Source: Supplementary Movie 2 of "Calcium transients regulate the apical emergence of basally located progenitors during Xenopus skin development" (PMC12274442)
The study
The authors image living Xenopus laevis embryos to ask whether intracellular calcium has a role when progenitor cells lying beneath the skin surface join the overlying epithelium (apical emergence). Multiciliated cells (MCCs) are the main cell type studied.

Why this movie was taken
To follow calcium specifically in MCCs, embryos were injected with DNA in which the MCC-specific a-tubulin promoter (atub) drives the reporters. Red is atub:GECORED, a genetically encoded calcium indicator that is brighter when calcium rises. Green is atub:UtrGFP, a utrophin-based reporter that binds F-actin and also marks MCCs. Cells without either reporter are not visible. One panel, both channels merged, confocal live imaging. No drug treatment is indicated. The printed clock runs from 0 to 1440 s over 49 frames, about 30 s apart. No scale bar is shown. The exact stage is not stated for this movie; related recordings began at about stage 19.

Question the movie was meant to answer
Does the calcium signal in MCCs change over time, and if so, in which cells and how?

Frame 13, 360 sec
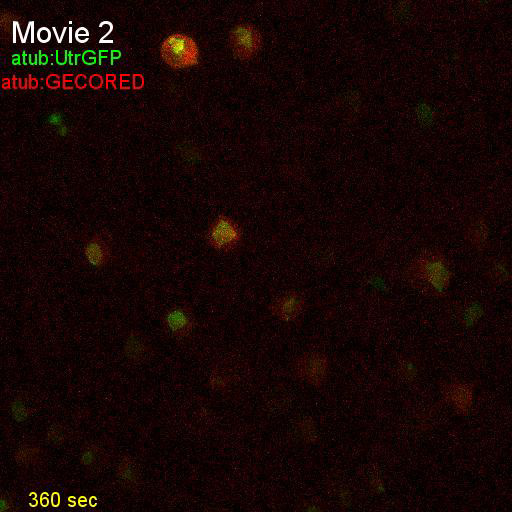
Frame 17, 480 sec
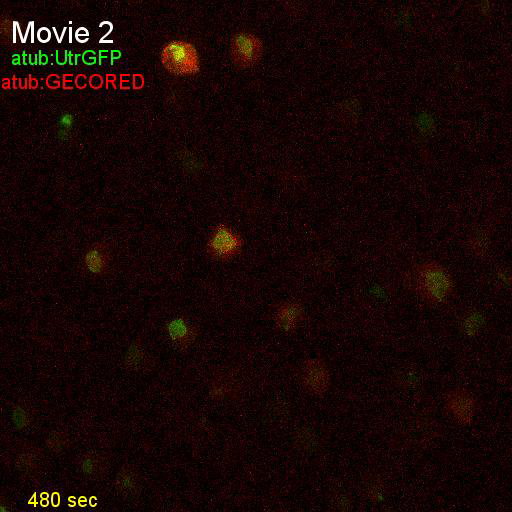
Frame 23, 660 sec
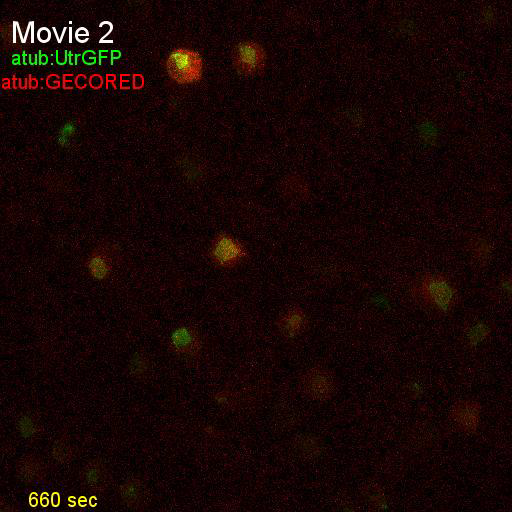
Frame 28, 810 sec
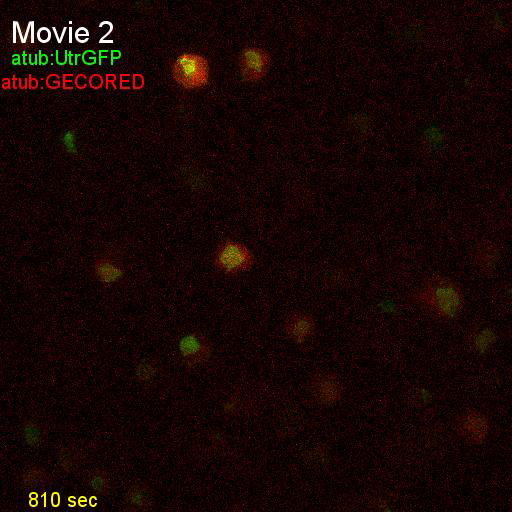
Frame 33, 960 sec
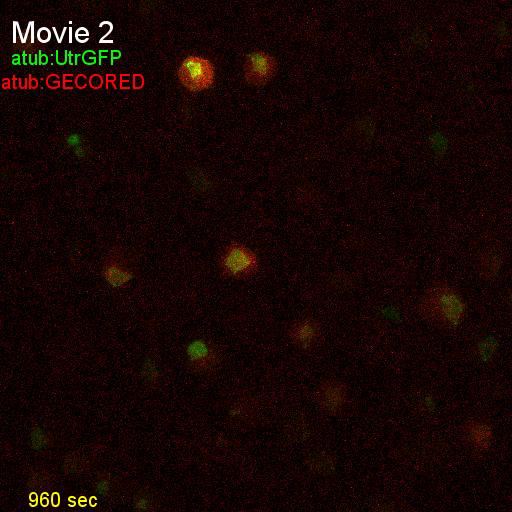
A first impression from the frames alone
A paired actin-rich structure repeatedly swings, separates and re-brightens. Seen in frames: the brighter spot moves to opposite sides of its dim partner between 240 and 690 s, the parts draw together, separate around 900-960 s, dim at the break, then persist as two spots with a gap from 1110 s while one brightens by 1440 s. Nearby MCCs do not rotate this way, so shared tissue movement does not explain it. Established knowledge: intercalating MCCs have been reported to extend protrusions and probe the vertices between outer cells before emerging. Inference: two leading protrusions of one not-yet-emerged MCC that alternate between junctions would fit; a fragment, a dying cell or a loosely attached cell remain possible. No GECO-RED rise is visible, but the reporter there may be too weak.

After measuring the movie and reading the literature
A tiny actin-rich pair rocks back and forth
In living frog-embryo skin, one small pair of actin-bright spots rocked back and forth about three times in 16 minutes while three pairs of nearby cells kept their orientation; it may be a not-yet-emerged ciliated cell testing where to surface, but the movie cannot rule out a cell fragment.

The tests that would identify this object, depth imaging, a junction marker and follow-up to emergence, cannot be run on this movie, and the one attempt to see a cell body around it did not succeed. What follows concerns one pair in one embryo.

Multiciliated-cell precursors must find a gap between outer skin cells before surfacing. In this movie, taken to show their calcium, one small pair of actin-bright spots rocks. Both bodies are visible in 49 of 49 frames. The line joining them swings by about 50-60 degrees and back roughly three times before frame 33; 0 of 3 control pairs step more than 1.34 degrees per frame, and fit error is about 1.2 degrees. Before the break the swings do not follow tissue steps. The bright spot moves more than the dim one, though neither is fixed.

Swings recur about every 210 s, but evidence for a rhythm is thin: p=0.0008 in a window chosen after looking, 0.04 on frames 1-33, and no rocking in the first eight frames or after frame 34.

The first reader's account needs correction. The bright spot stays on one side of its partner. Frames 33-34 span an acquisition break, with a field jump of about 28 px and a 15% drop in red background, so the dimming and last swing there cannot be trusted. Afterwards the pair widens to 17.5 px and the bright spot recovers to its highest level. Brightness does not follow the swings, and the pair's net displacement matches that of a nearby cell.

Cause is untested. Vertex probing by a not-yet-emerged precursor leads (about 0.45, inference): such cells are known to touch, pull and release several vertices, building up actin at the chosen one (PMC9616887). Against it, the spots are round, no linking process is seen, and a 2APB-treated cell in Movie 5 shows spokes instead. A loosely held fragment or dying cell remains open (about 0.3). Red is faint and follows green, so calcium cannot be judged.

Repeat: 0 of 2 roughly comparable movies, a weak negative, since the scan had no positive control and Movie 10 is drug-treated.

The source paper names probing as a calcium-independent step. Figs 1, 2 and 6 and Supplementary Fig. 1 do not show this pair; ten supplementary pages were not viewed. Probing is published; only a possible rhythm is left as new. A z-stack with a junction marker at 10-s intervals would decide.

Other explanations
1. Fragment or dying MCC, loosely held and rocked passively: about 0.3. For: round compact dumbbell, little red signal, no cell body shown. Against: travels with the tissue, swings do not follow tissue steps before the break, U brightens again late. PMC9616887 reports death of 14% of LSR-depleted MCCs after failed integration; a control rate was not seen in the passages read.
2. Two separate MCC tips: about 0.1. For: separation changes 8.5 to 17.5 px. Against: L shifts right as U shifts left in frames 10-13.
3. Blebbing or another motile reporter-positive cell: about 0.1. For: round bodies. Against: both bodies persist for 24 min.
4. Imaging artefact as the cause of the swings before frame 33: about 0.05, because 0 of 3 control pairs rotate and the label lies above the pair. Separately, the dimming and jump at frame 34 are probably an acquisition artefact (about 0.7).

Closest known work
PMC9616887 (opened in passages), the nearest: Xenopus MCCs extend F-actin filopodia to several vertices, move laterally between them, pull, detach with recoil, and accumulate actin at the chosen vertex. Same: cell type, actin reporter class, alternation and actin build-up. Differs: there filopodia are resolved with junction markers and z. Left as possibly new: only the rocking of a two-spot structure with a tentative 3.5-min recurrence, which was not seen in the passages read.
PMC11942550 (opened in passages): stochastic calcium bursts and apical contraction in MCCs after intercalation; actin network in caps, no moving pair.
PMC10482390 (search result only): MCC extrusion late in development; different stage.

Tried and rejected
Rejected: whole-tissue rotation (0 of 3 control pairs); drift (step correlations excluding the break); fit noise (1.2 deg); label occlusion (label sits above the pair; an early red background that included label rows was redone).
Looked for and not found: link of angle to U brightness; red cell body (that null is broad because random points hit cells and text).
Pair scan: of 12 pairs listed in Movie 10, two had large angle ranges (97 and 267 deg); inspected, they were detections in or beside single MCC caps, not isolated pairs. One more, with a 34-deg range, was not inspected. Every Movie 11 pair in the printed list had a range of 30 deg or less, but the list was cut off by the output limit. The same scan failed on the main movie (3 tracks; fixed label defeated phase-correlation drift), so it has no positive control. The simpler tracker of a check did pick this pair as the most mobile of 11 tracks, without clean separation from tracks with peak switching.

